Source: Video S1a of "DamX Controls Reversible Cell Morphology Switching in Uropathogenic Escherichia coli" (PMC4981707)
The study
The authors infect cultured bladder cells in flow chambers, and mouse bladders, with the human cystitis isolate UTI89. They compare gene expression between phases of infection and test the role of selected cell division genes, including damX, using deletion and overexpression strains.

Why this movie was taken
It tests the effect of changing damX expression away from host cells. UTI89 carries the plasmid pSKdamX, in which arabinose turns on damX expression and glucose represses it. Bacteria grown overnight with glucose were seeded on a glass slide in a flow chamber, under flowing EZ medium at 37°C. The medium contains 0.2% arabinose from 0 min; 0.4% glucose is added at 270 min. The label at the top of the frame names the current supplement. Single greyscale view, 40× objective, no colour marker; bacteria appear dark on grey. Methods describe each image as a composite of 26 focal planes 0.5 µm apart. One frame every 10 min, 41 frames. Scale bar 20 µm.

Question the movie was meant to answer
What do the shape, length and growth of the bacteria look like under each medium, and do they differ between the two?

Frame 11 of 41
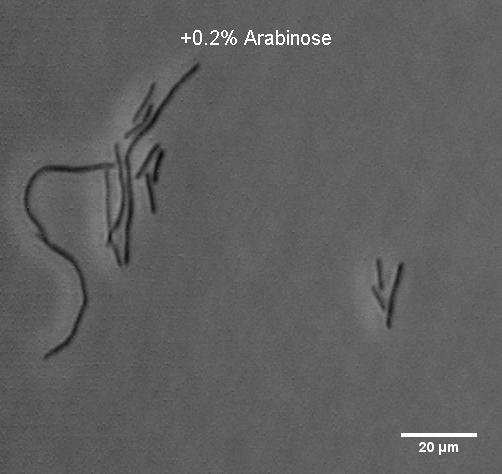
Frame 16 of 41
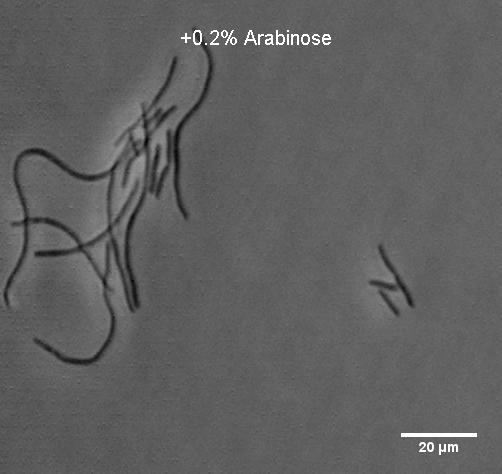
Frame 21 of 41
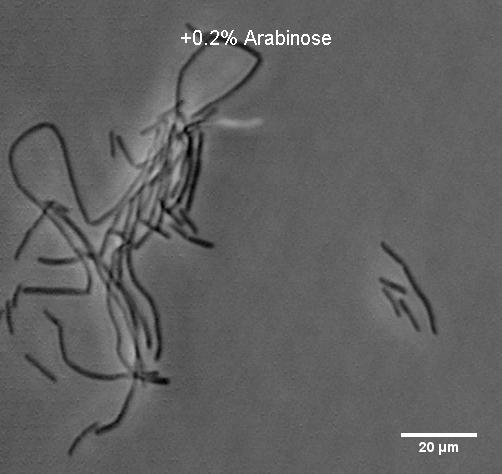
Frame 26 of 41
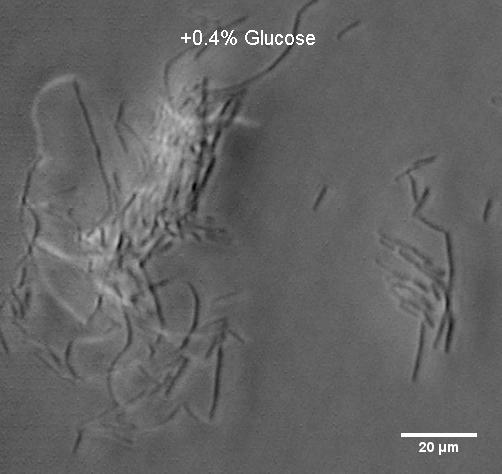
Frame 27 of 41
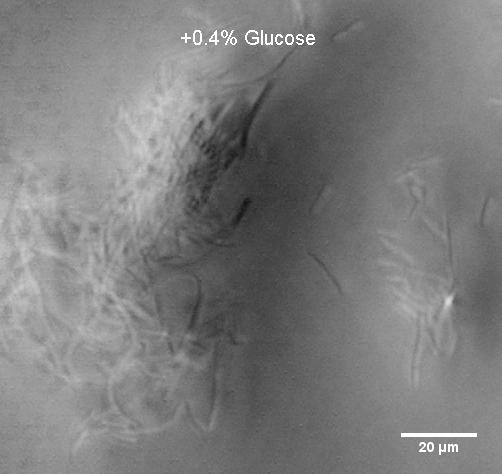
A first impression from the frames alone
Division catches up before the repressor arrives. Frames: filaments that had elongated to tens of micrometres start yielding short cells, short rods multiply in the upper cluster, and the right-hand filament sheds a daughter, all while the label reads arabinose. The label changes at frame 23, and the stated glucose time (270 min) would fall at frame 28, so either timing leaves this recovery unexplained by glucose. Inference: DamX falls (plasmid loss, arabinose consumption, selection for weak expressers), the divisome adapts, or the block depends on growth rate. Slower growth alone fits poorly, because one long lineage still nearly doubles.

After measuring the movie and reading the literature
Long bacteria were dividing before the labelled glucose
While the movie's label still says the filament-inducing sugar is on, three of about ten long bacteria pinch off short cells, but rods nearby had been dividing all along and long cells were already splitting, so this looks like an uneven, incomplete block rather than a sudden recovery.

What cannot be tested comes first. No second damX-induced movie exists in the set, no damX run stays in arabinose past the switch, nothing reports DamX or plasmid, and no log says when glucose entered. Cause and reproducibility stay open.

What is seen. Before the label changes at frame 23, 3 of about 10 filaments shed end cells shorter than 10 um (denominator by eye). The right-hand one gives 20.2 + 5.6 um at frame 19; an upper segment gives 19.6 + 8.6 um at frame 19, the small daughter becoming 4.7 + 6.2 um; the left end segment gives 16.9 + 8.0 + 5.0 um at frame 21. A fourth tip breaks into rods by frame 22, but its parent was not traced. So these short cells do not descend only from rods.

What speaks against the claim. Division did not start at frame 16. Three filament divisions occurred at frames 11-15, including the longest filament, 78.9 um, splitting into 47.1 + 48.3 um. Right-hand rods divided from the early frames, and upper-cluster rods multiplied throughout. Other long filaments show no clear short product by frame 22. Late division is not only terminal: the right-hand filament also split internally by frame 23. A shift from large to small daughters is suggested by six picked events in one field, no more.

Timing. The label switches at 220 min on the stated interval, the caption says 270. Frame-1 cells are already 6.6-10.4 um, so the movie may begin about 50 min into arabinose. Shedding would still precede glucose by about 40 min, but early entry cannot be excluded (about 0.2).

Explanation. An uneven, incomplete block that eases in some filaments fits best (about 0.6). The unevenness of division is seen; variation in DamX is inferred. UTI89 with this plasmid makes no filaments in liquid arabinose (Fig S5), so the block is conditional. Uneven P_BAD switch-on is a weak cause at this dose, and plasmid loss fits poorly with three filaments shedding within 2-3 frames.

Literature. The source credits reversal to glucose; Fig 5d shows rods among filaments under arabinose, unremarked. End pinching with rising frequency is known for reverting UTI89 filaments (PMC9233674). What is left as new is the same behaviour, in 3 of about 10 filaments of one field, under a label that still says arabinose. The practical point is a caution: this movie alone cannot credit all of the reversal to glucose.

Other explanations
1) Timing or label error, glucose already present by f18-19: about 0.2. For: label changes at f23 (220 min if f1 = 0) but the caption says 270 min, so the timing is inconsistent. Against: cells already long at f1 suggest f1 is about 50 min into arabinose, making f23 = 270 min (inference); shedding at f19 would still precede glucose by about 40 min, and tubing delay would make arrival later. No flow log.
2) Arabinose depletion by metabolism or shielding in the clump: about 0.08. Against: medium flows, and the right-hand group of a few cells sheds at the same time.
3) True recovery by plasmid loss or suppressor: about 0.07. Against: 3 filaments shed within 2-3 frames, and rods were present from the start. I found no statement on antibiotic in the chamber medium.
4) Growth slowing alone: about 0.05. For: the longest filament's relative elongation slowed, and the right-hand filament's summed length rose only 24.6 to 25.8 um from f18 to f19. Against: its long daughter then grew 20.2 to 28.0 um in 20 min (f19-21).
5) Short cells come only from rods that never filamented or from drift: refuted for the 3 traced filaments; likely for most upper-cluster rods (not lineage-traced). The lone 8.3 um rod at lower left appears to have arrived by flow.

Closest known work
Nearest: PMC9233674 (opened, passages): UTI89 filaments released from infected cells wait very different times to divide, then often pinch rods from one end, with rising frequency. Same strain and geometry. Left as new: only that 3 of about 10 filaments do this while the label still names the inducer.
PMC4981707 (source, opened): credits reversal to glucose.
PMC3935871 (opened, passages): P_BAD switch-on fast and uniform at high arabinose, heterogeneous at low; bears on cause only.
PMC6206680 (opened, passages): a damX region among arabinose-expressed inducers of filamentation; no reversal under inducer described in the passages read.
PMC6133276 and PMC5061873 (not opened, abstracts only): filaments resume division when FtsZ is restored; differs because the block is lifted on purpose.
Searches in checks showed no paper on damX-induced filaments reverting under continued inducer; the search covers titles and abstracts only.

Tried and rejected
Automatic component lengths for the whole field: clumps, crossings, label text and scale bar make counts and maxima unusable; replaced by endpoint-guided tracing with overlays checked by eye. Automatic isolated-cell lengths found usable numbers in the controls but only 1-6 detections per window in the main movie's arabinose phase. Focus loss at f27 as a marker of medium change: rejected, since both controls defocus at f15 without a change of medium. Division rate not computed: rods overlap in the upper cluster after about f17, and right-hand cells are lost to flow. My first draft gave early daughters as '28-48 um' and implied that end division replaced internal splitting; a 21.6 um segment at f17 and the internal split at f21-23 speak against so clean a shift, and it is now narrowed.

